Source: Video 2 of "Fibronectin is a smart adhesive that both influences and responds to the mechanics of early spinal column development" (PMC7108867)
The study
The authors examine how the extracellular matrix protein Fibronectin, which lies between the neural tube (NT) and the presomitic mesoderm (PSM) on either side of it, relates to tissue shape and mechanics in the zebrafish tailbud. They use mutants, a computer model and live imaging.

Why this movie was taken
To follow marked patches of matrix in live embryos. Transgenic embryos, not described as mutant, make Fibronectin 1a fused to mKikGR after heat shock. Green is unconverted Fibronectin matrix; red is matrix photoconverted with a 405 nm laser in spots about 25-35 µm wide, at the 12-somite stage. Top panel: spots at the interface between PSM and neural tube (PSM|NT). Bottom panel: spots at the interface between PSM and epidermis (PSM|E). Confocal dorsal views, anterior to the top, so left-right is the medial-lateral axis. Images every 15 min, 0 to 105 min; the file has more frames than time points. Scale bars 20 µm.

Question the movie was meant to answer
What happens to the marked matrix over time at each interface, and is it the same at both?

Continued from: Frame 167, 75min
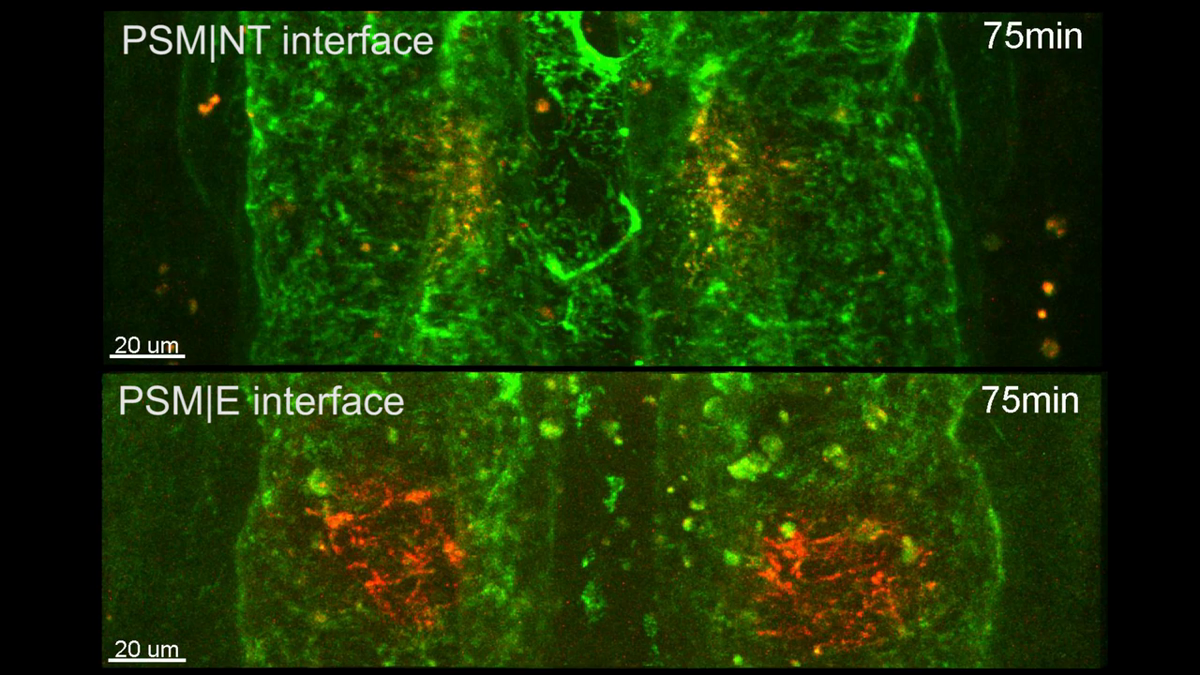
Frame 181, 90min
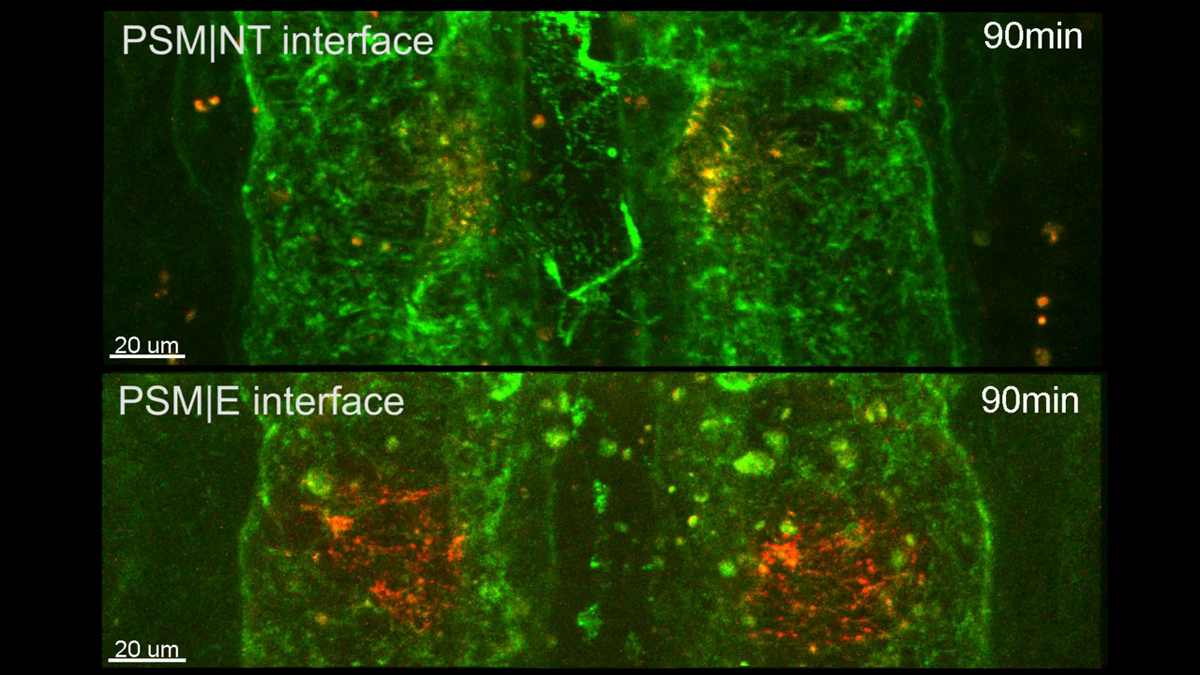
The Fibronectin matrix begins to mark what is probably a forming segment border: a bright band bends inward at the left lateral edge of the anterior mesoderm, and transverse matrix crosses the right side at a similar level.

Beside the neural tube, medial closure stays slow. Fibrils from the two sides approach by about 1 µm and the patch centres lie about 69 µm apart. Both patches shift the same way, the right by about 2 µm, with the left medial edge almost still, so most of that movement is drift and medial packing gains little support. Both patches lose their posterior tails of converted fibrils and the left dims, so turnover, bleaching or focus also matter.

The patches slip 1-3 µm anteriorly while the midline cable moves about 4-7 µm posteriorly, and its bend sharpens between straighter arms, perhaps because it is being pulled taut. Midline clumps in the epidermis-level embryo also move posteriorly while its marked patches do not, so midline tissue is probably elongating past its flanks.

Beneath the epidermis, fibrils close by a further 2 µm. The patches stay broad but thin further, leaving fine mediolateral threads and a dense medial clump on the right.

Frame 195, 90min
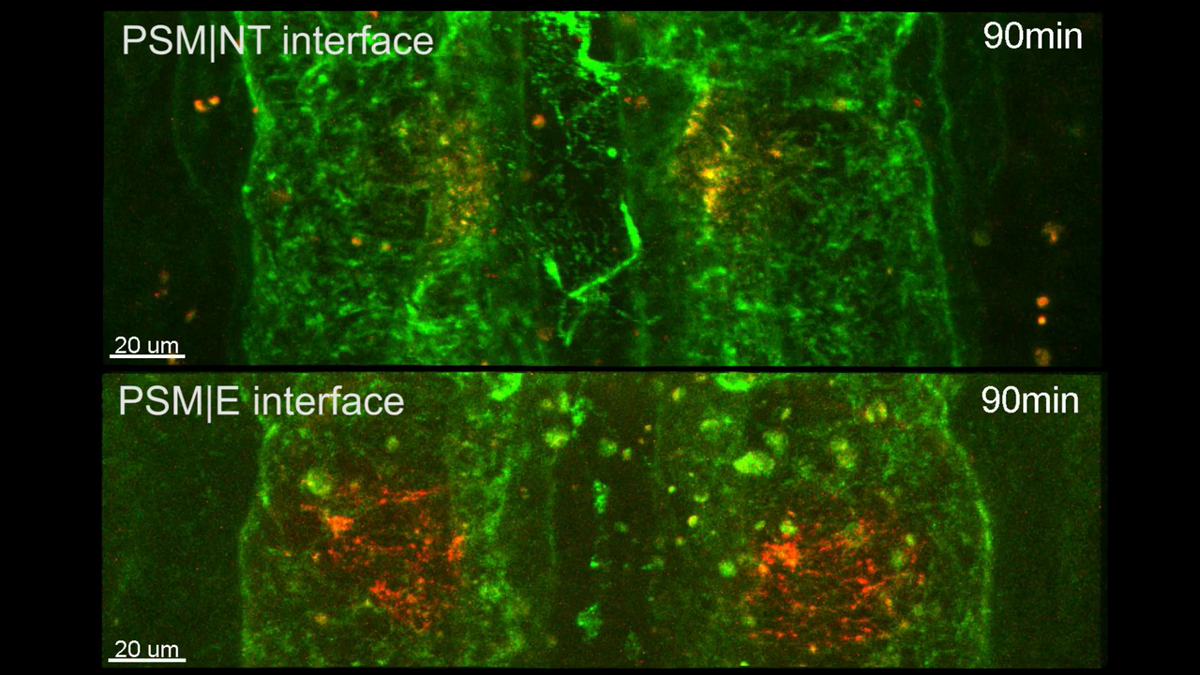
The Fibronectin matrix has had no further time to move or remodel: the clock still reads 90 min, and the converted fibrils at both interfaces and the bent midline cable are unchanged. This held time point does not show that medial closure has ended.

By 90 min the patch centres have closed by about 12 of 82 µm beside the neural tube, against about 9-10 of 121 µm beneath the epidermis, roughly 15% versus 8%. Loss of lateral signal inflates the first figure. The fibrils themselves have closed by roughly 8 and 13 µm, about 10-11% at each interface.

The patches' shapes separate the interfaces more clearly. If they were simply deforming with converging, elongating tissue, they should narrow mediolaterally and lengthen along the body. Those beside the neural tube do shorten mediolaterally, but those beneath the epidermis stay broad, the right one shortens along the body, and many of their threads run mediolaterally. Cells crawling or pulling across this matrix, probably through integrins, could comb or stretch fibrils that way while the sheet is carried medially.

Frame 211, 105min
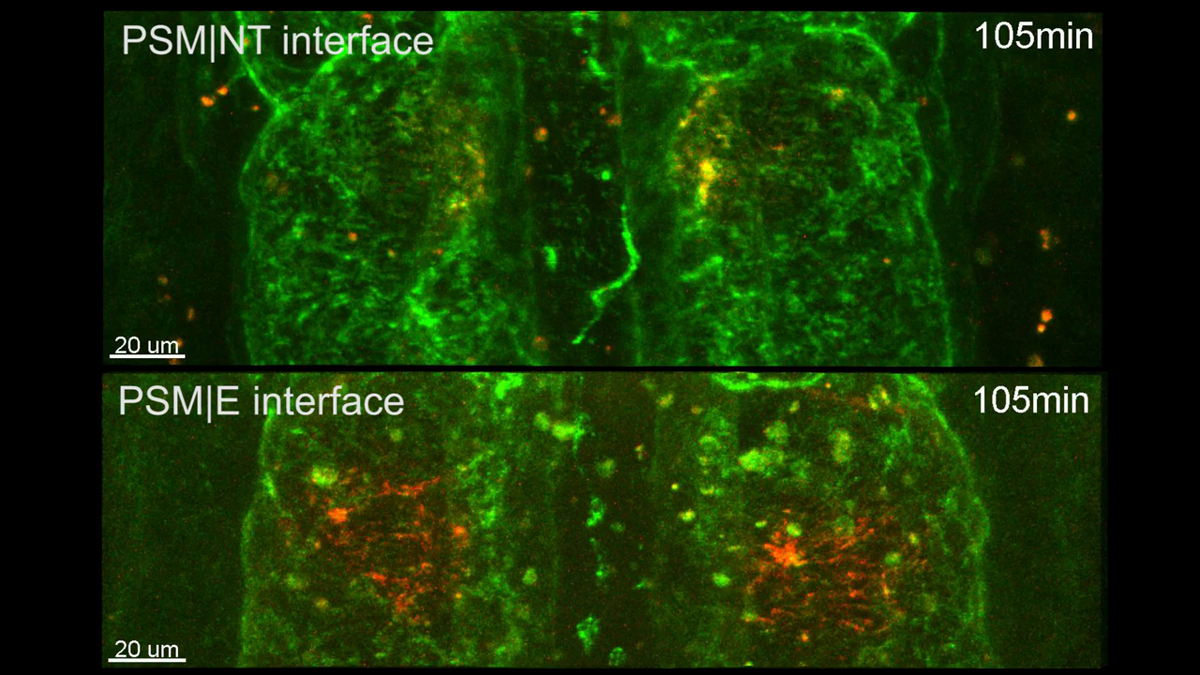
The anterior mesoderm is probably segmenting: the border hinted at earlier now closes into an outline, so that Fibronectin surrounds a rounded block beside the neural tube, with an arched anterior border and a deep notch at its left lateral edge. A longer arc also appears anteriorly on the right in the epidermis-level embryo. In zebrafish somites, integrins α5 and αV are both required for Fibronectin assembly at such borders [PMC8227800].

The marked matrix beside the neural tube follows the block's medial face, the left patch as a thin curved band and the right as an arc with a dense clump. The centres lie about 65 µm apart, and the fibrils close by only 1-1.5 µm, to which border rounding may contribute. Beneath the epidermis, fibril closure nearly stops and the thinning mediolateral threads persist. Overall, fibrils are carried medially at both interfaces, but only the matrix beside the neural tube collapses into a narrow band, partly through loss of lateral signal.

The midline cable slides about 4 µm further posteriorly, loses an arm and curves more gently, which weakens my suggestion that it was pulled taut; focus may have shifted, since the fine mesh there also fades.

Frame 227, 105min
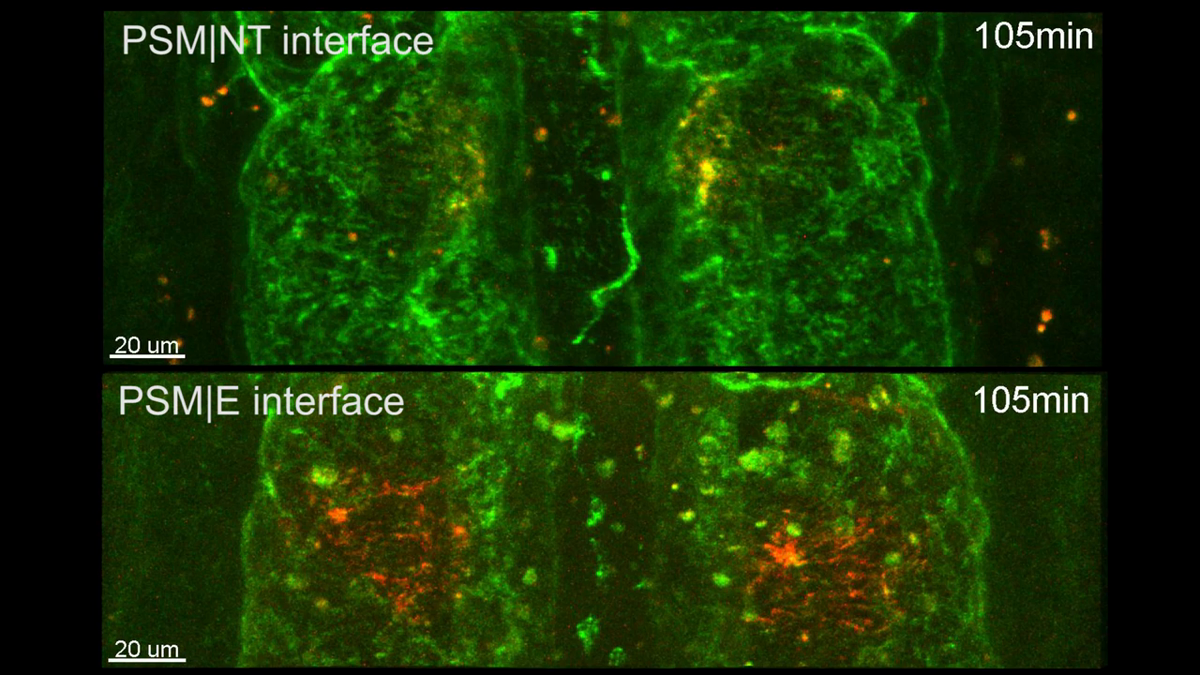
The Fibronectin matrix has had no further time to move or remodel: the clock still reads 105 min, and the marked fibrils at both interfaces, the block's border and the midline cable are unchanged.

Over the whole movie, fibrils beside the neural tube close by about 10 of 82 µm and those beneath the epidermis by about 13 of 121 µm, roughly 11-12% each. Matrix in the lateral mesoderm closes by nearly 10 µm too. Most closure comes before 90 min, when the segment border first shows, so border formation alone is unlikely to drive it; convergence of the whole mesoderm is likelier, carrying the matrix gripped by its cells.

The interfaces differ in what happens within the marked matrix. Beside the neural tube it is compressed by about 20% mediolaterally, loses its lateral part and lies beside a boundary where midline tissue slides posteriorly. Beneath the epidermis it stays broad and thins into mediolateral threads. With one embryo per interface and fading signal, the movie supports this difference without identifying the force behind it.

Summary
Fibronectin matrix joins the presomitic mesoderm to the neural tube and epidermis. Cells generally assemble and pull its fibrils through integrins, so marked matrix can be carried or rearranged. At 0 min, the marked patches were compact beneath the epidermis and more granular beside the neural tube. By 15 min both had opened into separate strands and begun to move medially.

Fibrils from the two sides approached by about 10 of 82 µm beside the neural tube and about 13 of 121 µm beneath the epidermis by 105 min. Matrix in the lateral mesoderm closed by a similar 10 µm, which suggests whole-tissue convergence. Beside the neural tube, the patches were also compressed mediolaterally and lost their lateral signal, becoming narrow bands by 75-90 min. Beneath the epidermis, they stayed broad as their nets thinned into mediolateral threads. Throughout, midline matrix slid posteriorly past the mesoderm. A border began to show at 90 min, and by 105 min Fibronectin outlined rounded anterior mesoderm, probably a forming somite, with marked matrix along its medial face. Neighbouring cells probably carry and remodel the matrix, but the forces were not seen.

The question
The movie partly answers the question. Marked matrix moves medially at both interfaces, by a similar roughly 11-12%, so the difference is not that one moves and the other stays. The difference is in shape: beside the neural tube each patch narrows from about 22-25 to 10-12 µm (compare 0, 45, 75 and 105 min), while beneath the epidermis patches stay nearly 30 µm wide and remodel internally (0, 45 and 90 min). Lateral fibrils moving further than medial ones by 30-45 min are the best evidence that the narrowing is partly real compression, of about 20%. The rest is less certain, because lateral signal fades and turnover, bleaching, focus or a steepening interface could contribute. The greater closure of patch centres beside the neural tube (about 20% versus 7-8%) largely reflects that lateral loss. With one embryo shown per interface, the movie supports a difference but does not establish its size or cause.

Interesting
1. Midline matrix moves posteriorly by roughly 25 µm over the movie while the patches beside the neural tube move about 15 µm anteriorly, and a marked strand at the right patch's medial edge slides off posteriorly by about 10 µm in the first hour. Midline tissue, probably including the notochord, may slide past the mesoderm; in zebrafish, axial and paraxial tissues bound by Fibronectin are thought to need such relative movement [PMC12633790]. I am confident of the displacement, less so of its cause. Tracking nuclei and matrix together in three dimensions would test this.

2. Many subepidermal strands run mediolaterally by 75-90 min, although the patches do not lengthen along the body and the right one shortens. Cells may comb or stretch fibrils locally while the sheet is carried medially. I am fairly sure of a modest alignment, and the mechanism is a guess. Imaging cell protrusions with the matrix, then cutting strands by laser to look for recoil, would test it.

3. Marked matrix lies along the medial face of the rounded block at 105 min, so older matrix may be reused in a somite boundary. Confidence is moderate, because overlapping depths could mislead. Optical cross-sections with a somite marker, following converted matrix for longer, would test reuse.

